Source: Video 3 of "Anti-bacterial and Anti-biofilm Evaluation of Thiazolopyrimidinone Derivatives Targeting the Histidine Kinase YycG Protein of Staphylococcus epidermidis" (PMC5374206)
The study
The authors made derivatives of a compound designed against the bacterial histidine kinase YycG and tested what they do to staphylococci, both free-living and in biofilms.

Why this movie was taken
It is one of five flow-channel movies, listed as DMSO control, H5-32, H5-33, H5-34 and H5-35. By that order this file should be H5-33; no label in the frames shown confirms it. S. epidermidis ATCC 35984, a biofilm-positive strain, was seeded into a BioFlux microfluidic channel and left 1 h at 37°C to attach. Fresh TSB medium containing the compound at 2 × MIC (about 6.3 µM for H5-33) was then flowed in at 0.15 dyn/cm². Single-panel bright-field view, 10× magnification, no fluorescent marker. Images were taken every 10 min for up to 16 h; the 97 frames fit that span. No scale bar or clock is visible in the frames shown.

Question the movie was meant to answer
What happens to attached bacteria, and to biofilm formation, over time under flow with the compound present?

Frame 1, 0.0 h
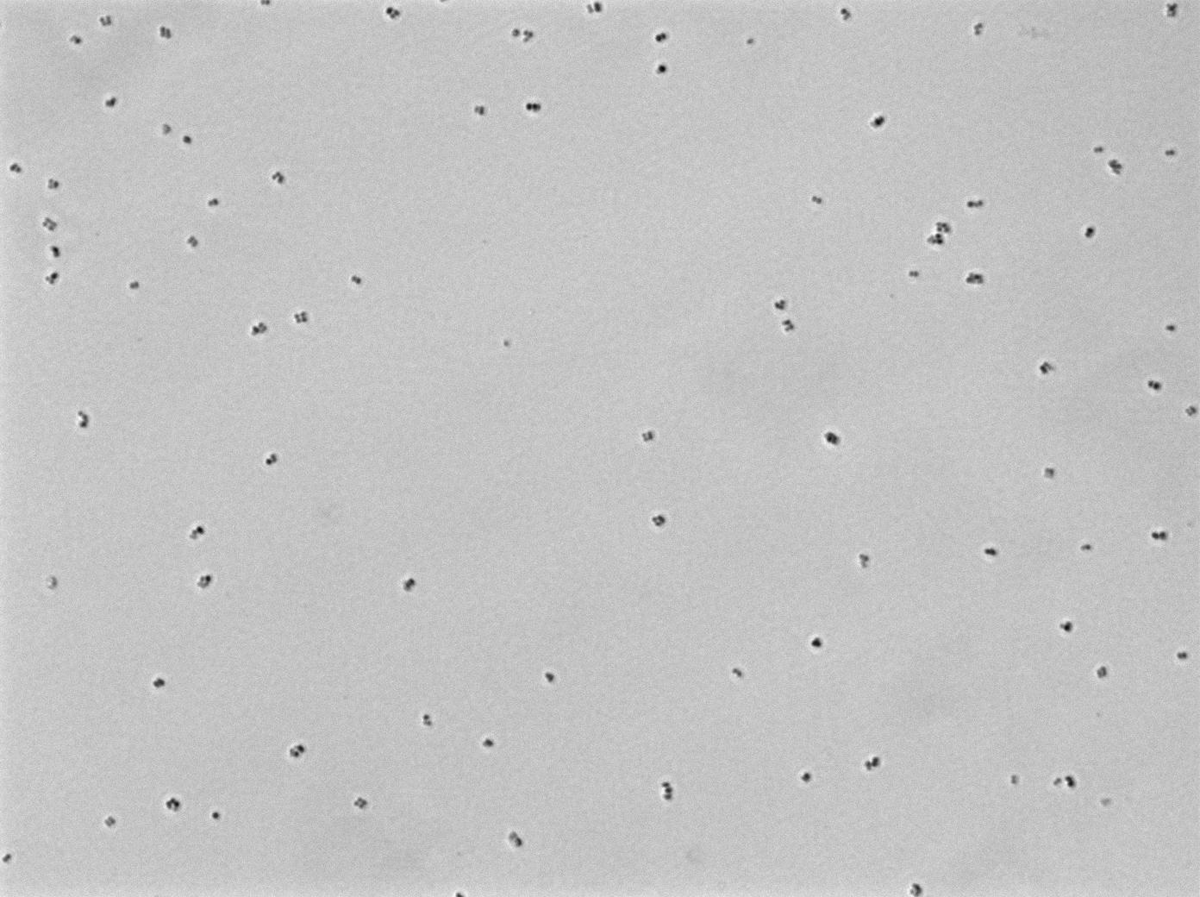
Staphylococcus epidermidis is at the starting point of biofilm formation here, with cells settled on the channel surface but not yet built into a community. About 80 small groups lie scattered over otherwise bare surface, mostly pairs, tetrads and little clumps. Staphylococci divide in successive perpendicular planes and daughters often stay joined, so many groups are probably siblings that landed together or divided during the hour of attachment.

In other work, surface proteins such as the autolysin AtlE, along with teichoic acids, help this species attach. Biofilm-positive strains like this one then make the sticky polysaccharide PIA, which binds dividing cells into layered microcolonies. YycG (WalK), a membrane histidine kinase, passes phosphate to YycF, which controls genes for the wall hydrolases that let the wall expand and daughters separate. The pathway is essential, so blocking it should stall growth and can kill cells.

The experiment asks whether attached cells exposed to the compound still divide, hold on against gentle shear and accumulate, or instead arrest, detach or lyse. Fresh medium feeds them while flow carries away loose cells, so expansion should come largely from attached founders. No microcolonies are visible yet. Contrast comes from the cell bodies, so this frame cannot show which cells are alive or whether matrix is present.

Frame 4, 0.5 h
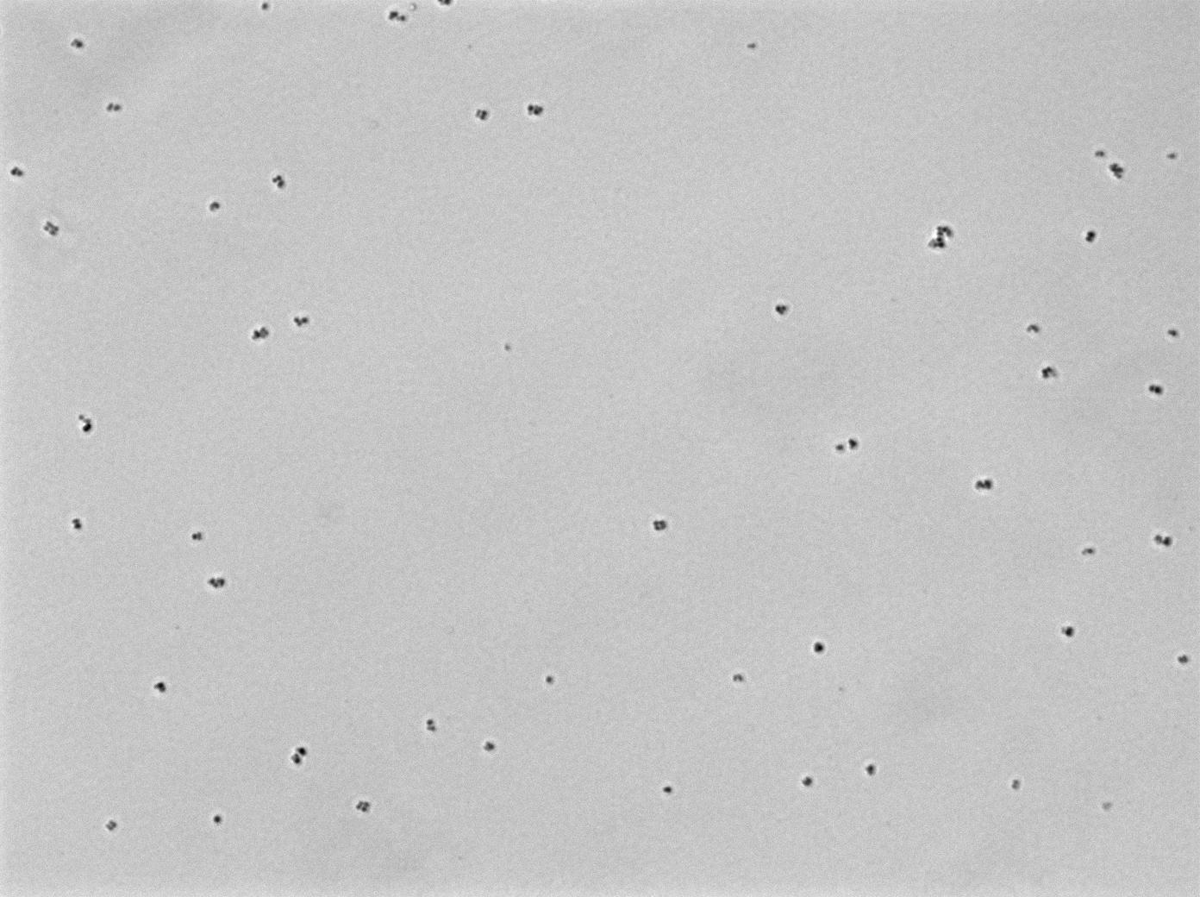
The attached population is being thinned, probably as flow strips off its weakest-held members. Roughly 80 groups have fallen to about 50, with most of the loss in the first ten minutes and much less afterwards. Whole pairs and clusters vanish without visible ghosts, which favours detachment over lysis, though complete lysis between images cannot be excluded. Wall hydrolase or growth effects of YycG inhibition would probably need longer. The other channels agree that this is not a simple compound effect: about four fifths of founders hold their places through the first ten minutes in the DMSO control and in the other three compound channels, against fewer than three fifths here, so uneven attachment in this channel is the likelier cause.

Anchorage also differs within groups: some survivors shed members and persist as smaller remnants, and one compact cluster has opened into two separate parts. A few groups appear on previously bare surface, so drifting cells can still lodge there.

The remaining founders mostly hold their places. A few show more distinct lobes, possibly from division, but reorientation could look the same, and no microcolony has formed.

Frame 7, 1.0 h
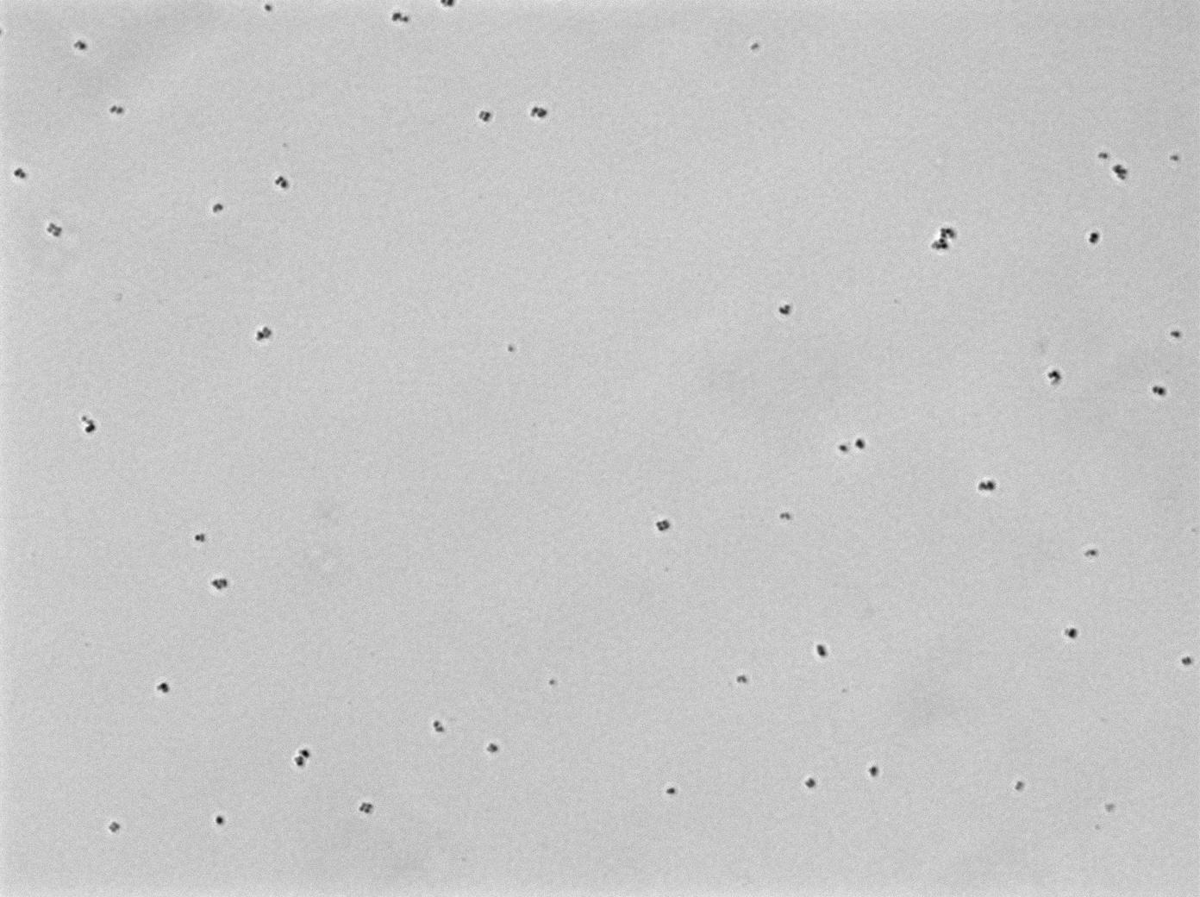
The attached population is now shedding only a few weakly held groups, and those that remain show no clear growth. Four groups present half an hour ago are gone, among them the bilobed cluster near the channel's far right and a small pair above a larger cluster. Because one small new group right of centre has lodged by 0.7 h and stayed, the total is only slightly below 50. Several other arrivals appear in a single image and are gone in the next, so contact alone does not secure a cell. One group on the left vanishes as a similar one appears a short way off, then that one goes too, probably a cluster that slipped before being carried away.

The cluster below the lost pair changed to a curved arrangement, and another group turned, so some founders are still pivoting on partial anchors.

In the DMSO control channel, cells divide without an evident lag: one cluster of about four opens into a chain of seven or eight within this first hour. Lag after attachment and limited resolution therefore explain the lack of enlargement here poorly, and early growth inhibition is the better reading.

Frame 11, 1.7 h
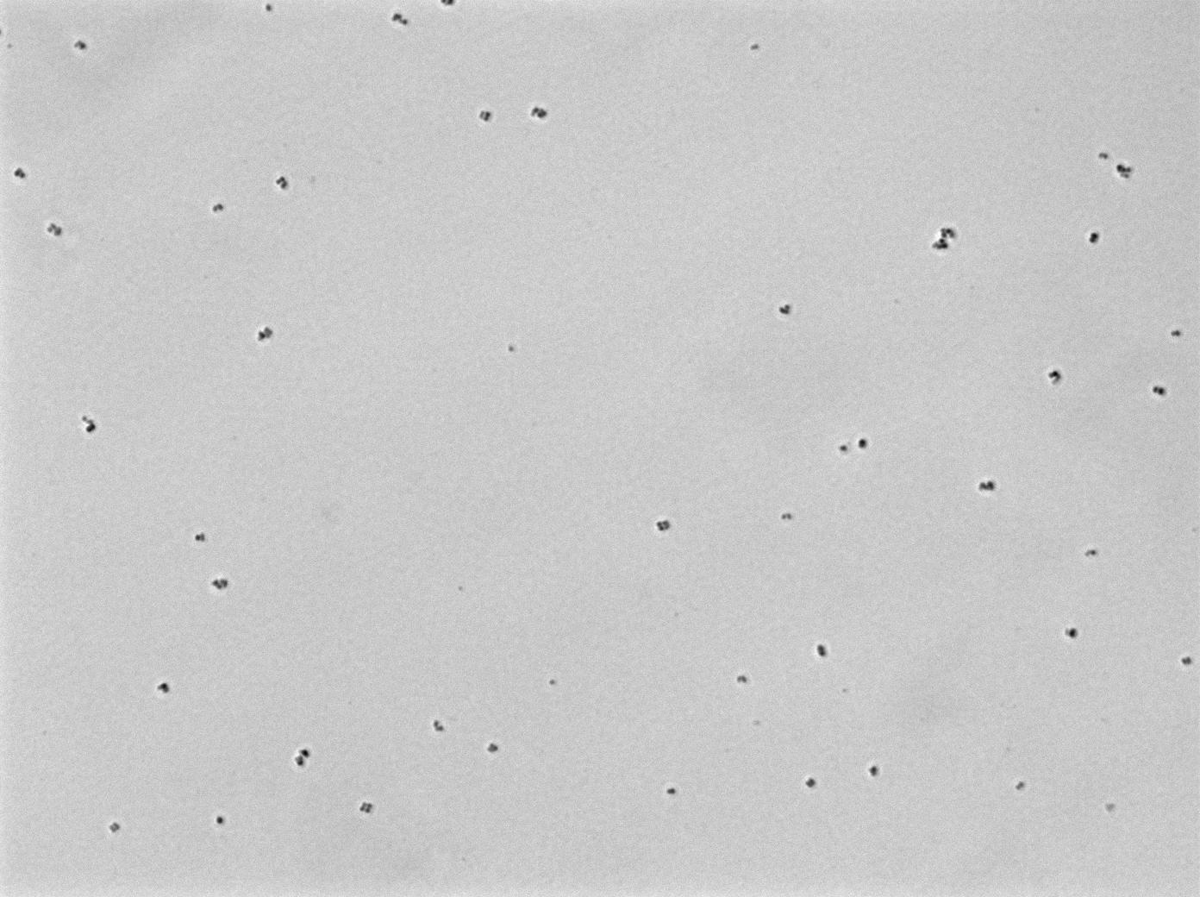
The attached population has become nearly stable: the loosely held cells are mostly gone, and the remaining founders resist the shear without visibly growing. Only two of roughly 50 groups are clearly lost, a small one at the far right early in the interval and a pair at the upper left by 1.3 h. A cluster that touches down near the upper edge at 1.3 h is gone ten minutes later, so new arrivals still fail to secure themselves. The cluster beside the lost right-hand group shifts and turns slightly, showing that its anchorage remains incomplete.

Almost every other founder keeps its size and lobed outline. In the DMSO control, the average attached group covers clearly more area by 100 minutes and several have become chains or small microcolonies, while here the average group is no larger than at the start. Lag is thus a weak explanation and growth inhibition a good one. The cells also keep their contrast, with no sign of widespread lysis. This suits arrest before any killing, perhaps through reduced wall remodelling, but intact outlines do not prove viability.

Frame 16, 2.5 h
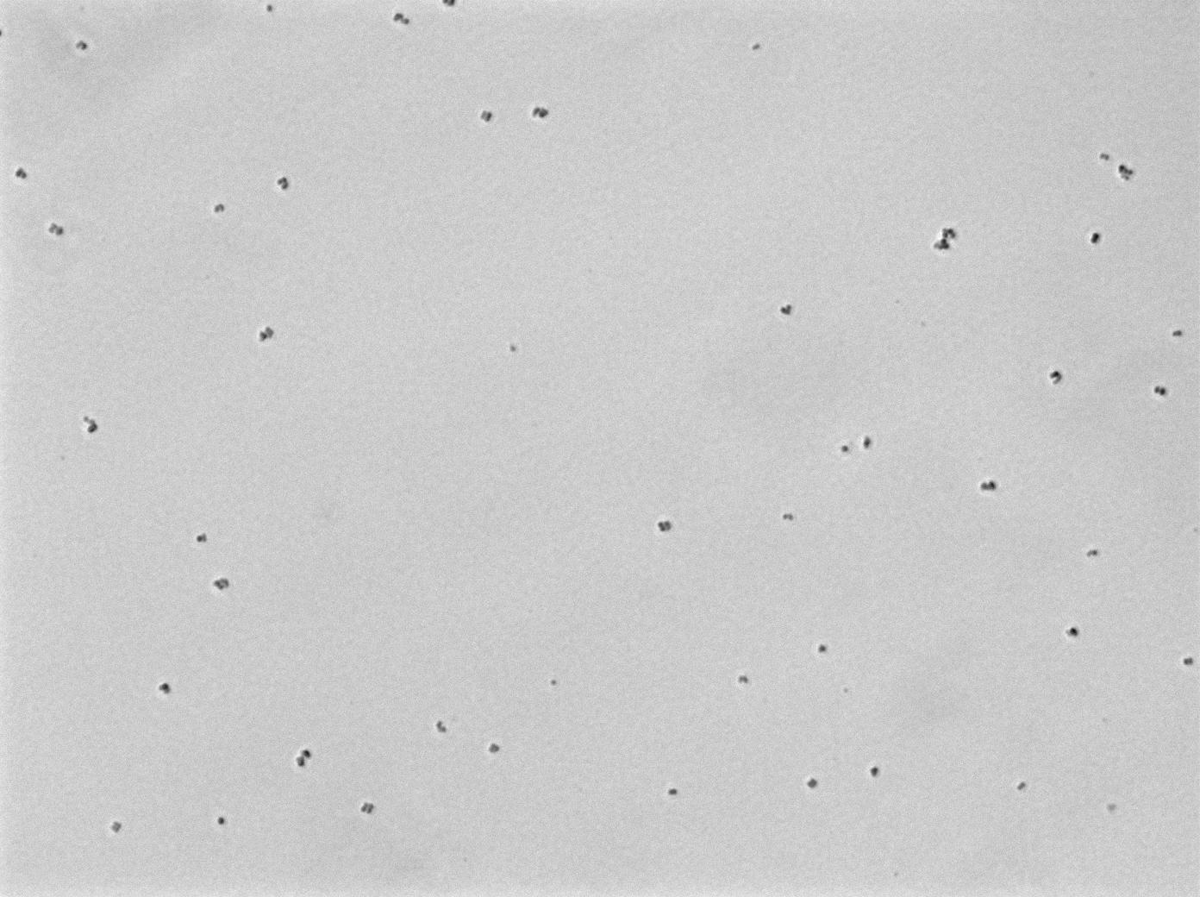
The attached population is now held firmly but is not building, with essentially all of its roughly 47 founders still in place and none clearly larger. The DMSO control makes the arrest plain: by 2.5 h its surviving groups are microcolonies of many cells, and most of its founders have shifted, merged or been swept away as they grew. Slow recovery common to all channels is therefore excluded. Growth itself seems to loosen attached groups, so the steadiness of the founders here is probably partly a result of their arrest. Undetected division with immediate loss of daughters is unlikely, because most groups keep nearly the same outline rather than swelling and shrinking.

Residual weakness shows within groups. One elongated group right of centre shrinks between 2.2 and 2.3 h, probably shedding a member while its better-anchored partner stays. Another, in the close couple above it, shifts slightly and becomes elongated, which suits pivoting better than division. Small arrivals at 1.8 and 2.3 h, and a larger dense one on the left at 2.2 h, are each gone ten minutes later, so recruitment remains negligible. No clear lysis is visible, and the outlines still cannot distinguish arrested cells from dead ones.

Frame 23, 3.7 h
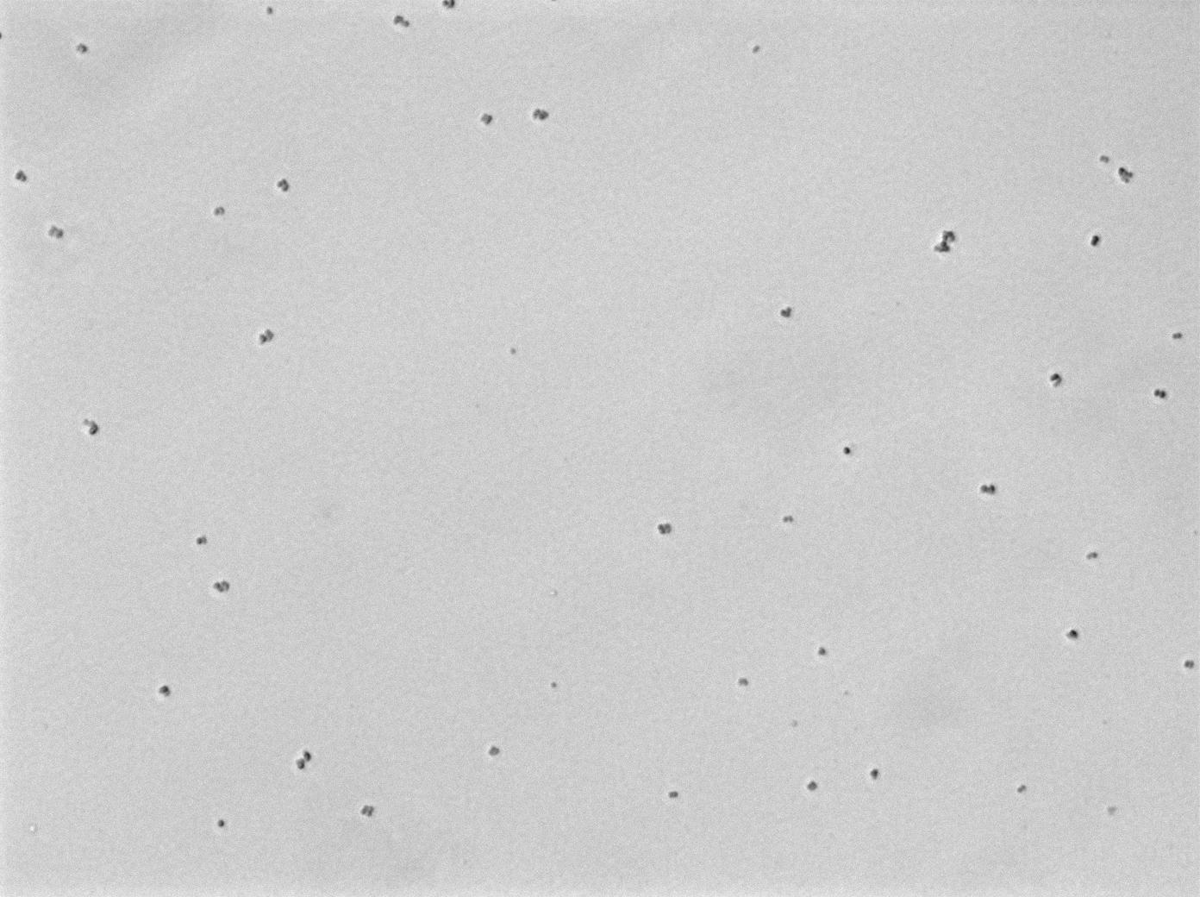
The attached population still fails to expand and loses a few more founders whole, so slow detachment continues without replacement growth. Three of about 47 groups go at separate times: by 2.7 h the elongated member of the close couple right of centre, probably the one that had earlier pivoted, then a bilobed group at the lower left between 3.0 and 3.3 h, and a small group near the lower left corner by 3.7 h. The first loss supports partial anchorage preceding release. Its former neighbour becomes darker and more compact by 3.0 h, perhaps by tipping upright; a gained cell cannot be excluded, but it does not enlarge afterwards. A faint speck stays at its edge, which may be a small body or particle held there.

Multicellular clusters also reach this surface without securing themselves. One seen at 2.8 h was probably the similar one farther along at 3.0 h; it lodges there through 3.2 h and is then gone, so even a brief hold fails. Another touches down beside a right-hand founder at 3.3 h and has left by 3.5 h. These could be groups shed upstream.

The other founders keep their size and contrast, which strengthens the case for growth arrest, though viability remains unknown.

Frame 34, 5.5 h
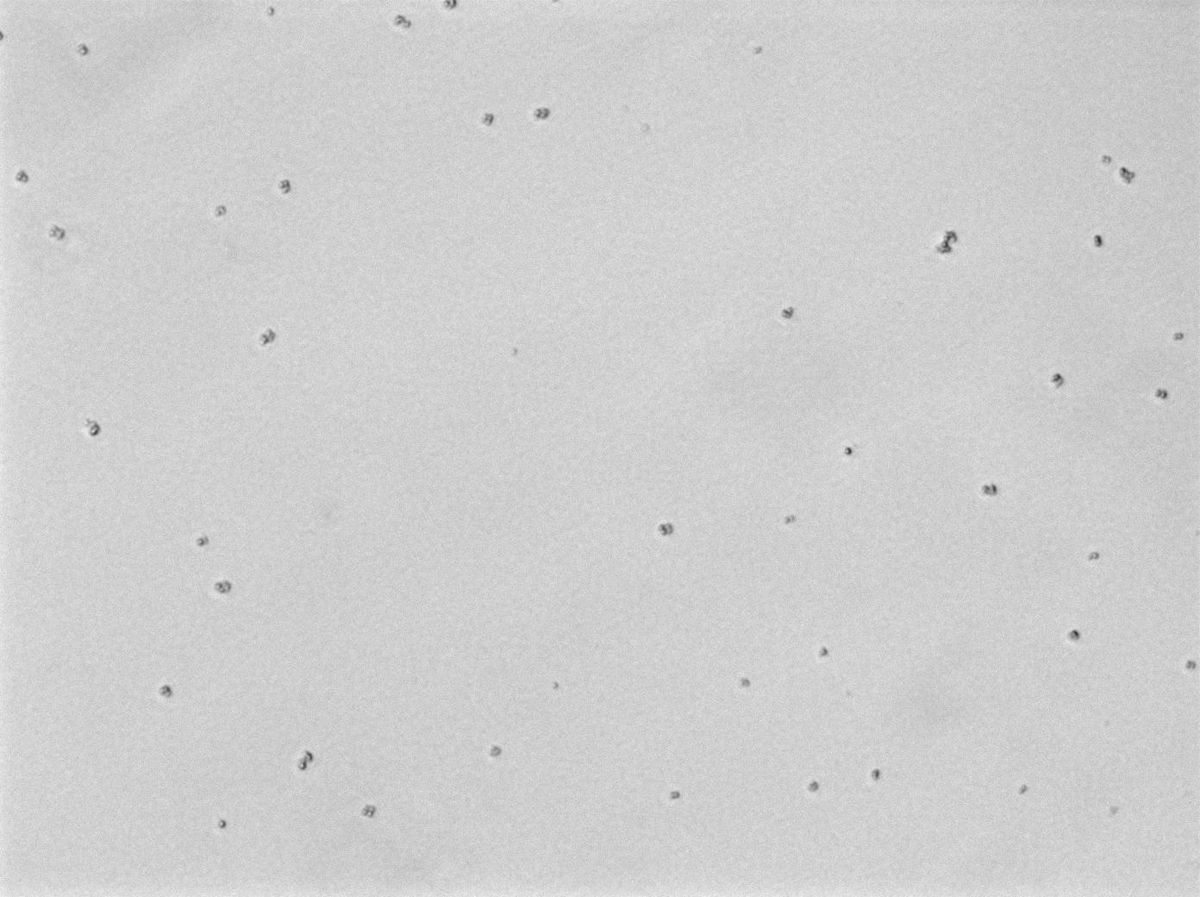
The attached population has come to a standstill: all of the roughly 45 founders remaining at 3.7 h still hold their places, and none has clearly gained a cell. The slow detachment of the previous interval has paused, so the survivors are probably the best-anchored fraction.

Over the same hours the DMSO control's microcolonies thicken into dense masses, and several then leave the field whole. The arrest here is therefore sustained and not shared by untreated cells, as expected if YycG signalling no longer supports the wall remodelling needed for enlargement and division, although bright field cannot show the target. Stable outlines also argue against daughters being made and continually swept away.

Recruitment still fails: a cell or small group beside a right-hand founder at 4.3 h and another at the upper left at 4.7 h are both gone in the next views. The founders look paler and more ring-like by 5.5 h, but the change is shared across the field and suits a focus shift better than lysis. Persistent bodies could still be dormant or dead.

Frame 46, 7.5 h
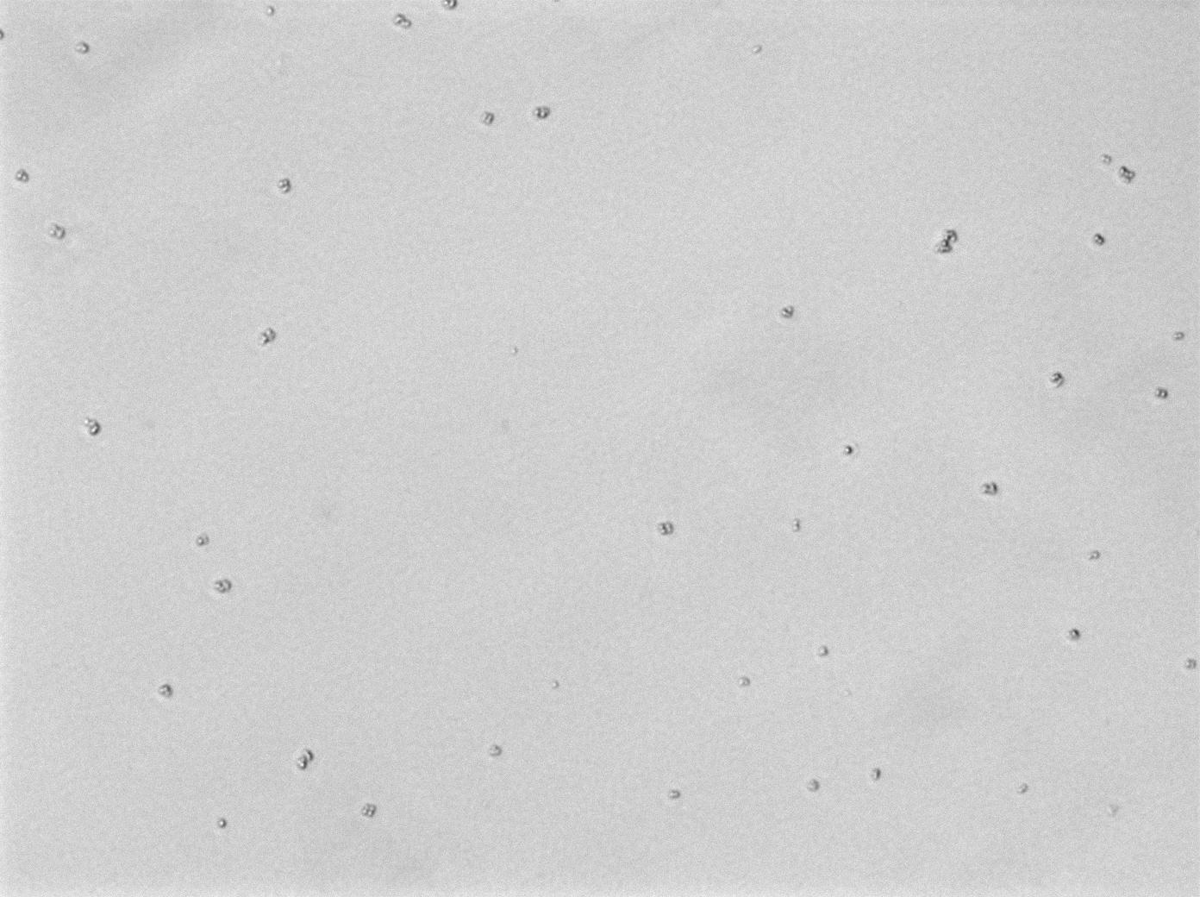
The attached population remains arrested while its weakest anchors continue to fail. One of the roughly 45 groups, a small one at the upper left beside a darker cluster, is gone by 5.8 h and is not replaced. It vanishes whole, which suits detachment better than lysis, although lysis between images is still possible. The pause in detachment was therefore not complete.

A small pair right of centre shifts slightly and turns from crosswise to upright between 6.8 and 7.2 h, then stays there. It is not an original founder but the recruit that lodged from the flow at 0.7 h, so it probably never spread its hold: its cells were attached at only a few points, and one gave way while another held or reattached.

The other groups keep their size. One at the lower left shows four lobes more clearly, but without a larger outline this reads as a tetrad in sharper focus, not new division. A tiny arrival at the left edge at 6.5 h fails to stay. After 7.5 h in rich medium the block shows no sign of easing, though persistent walls cannot distinguish stasis from death.

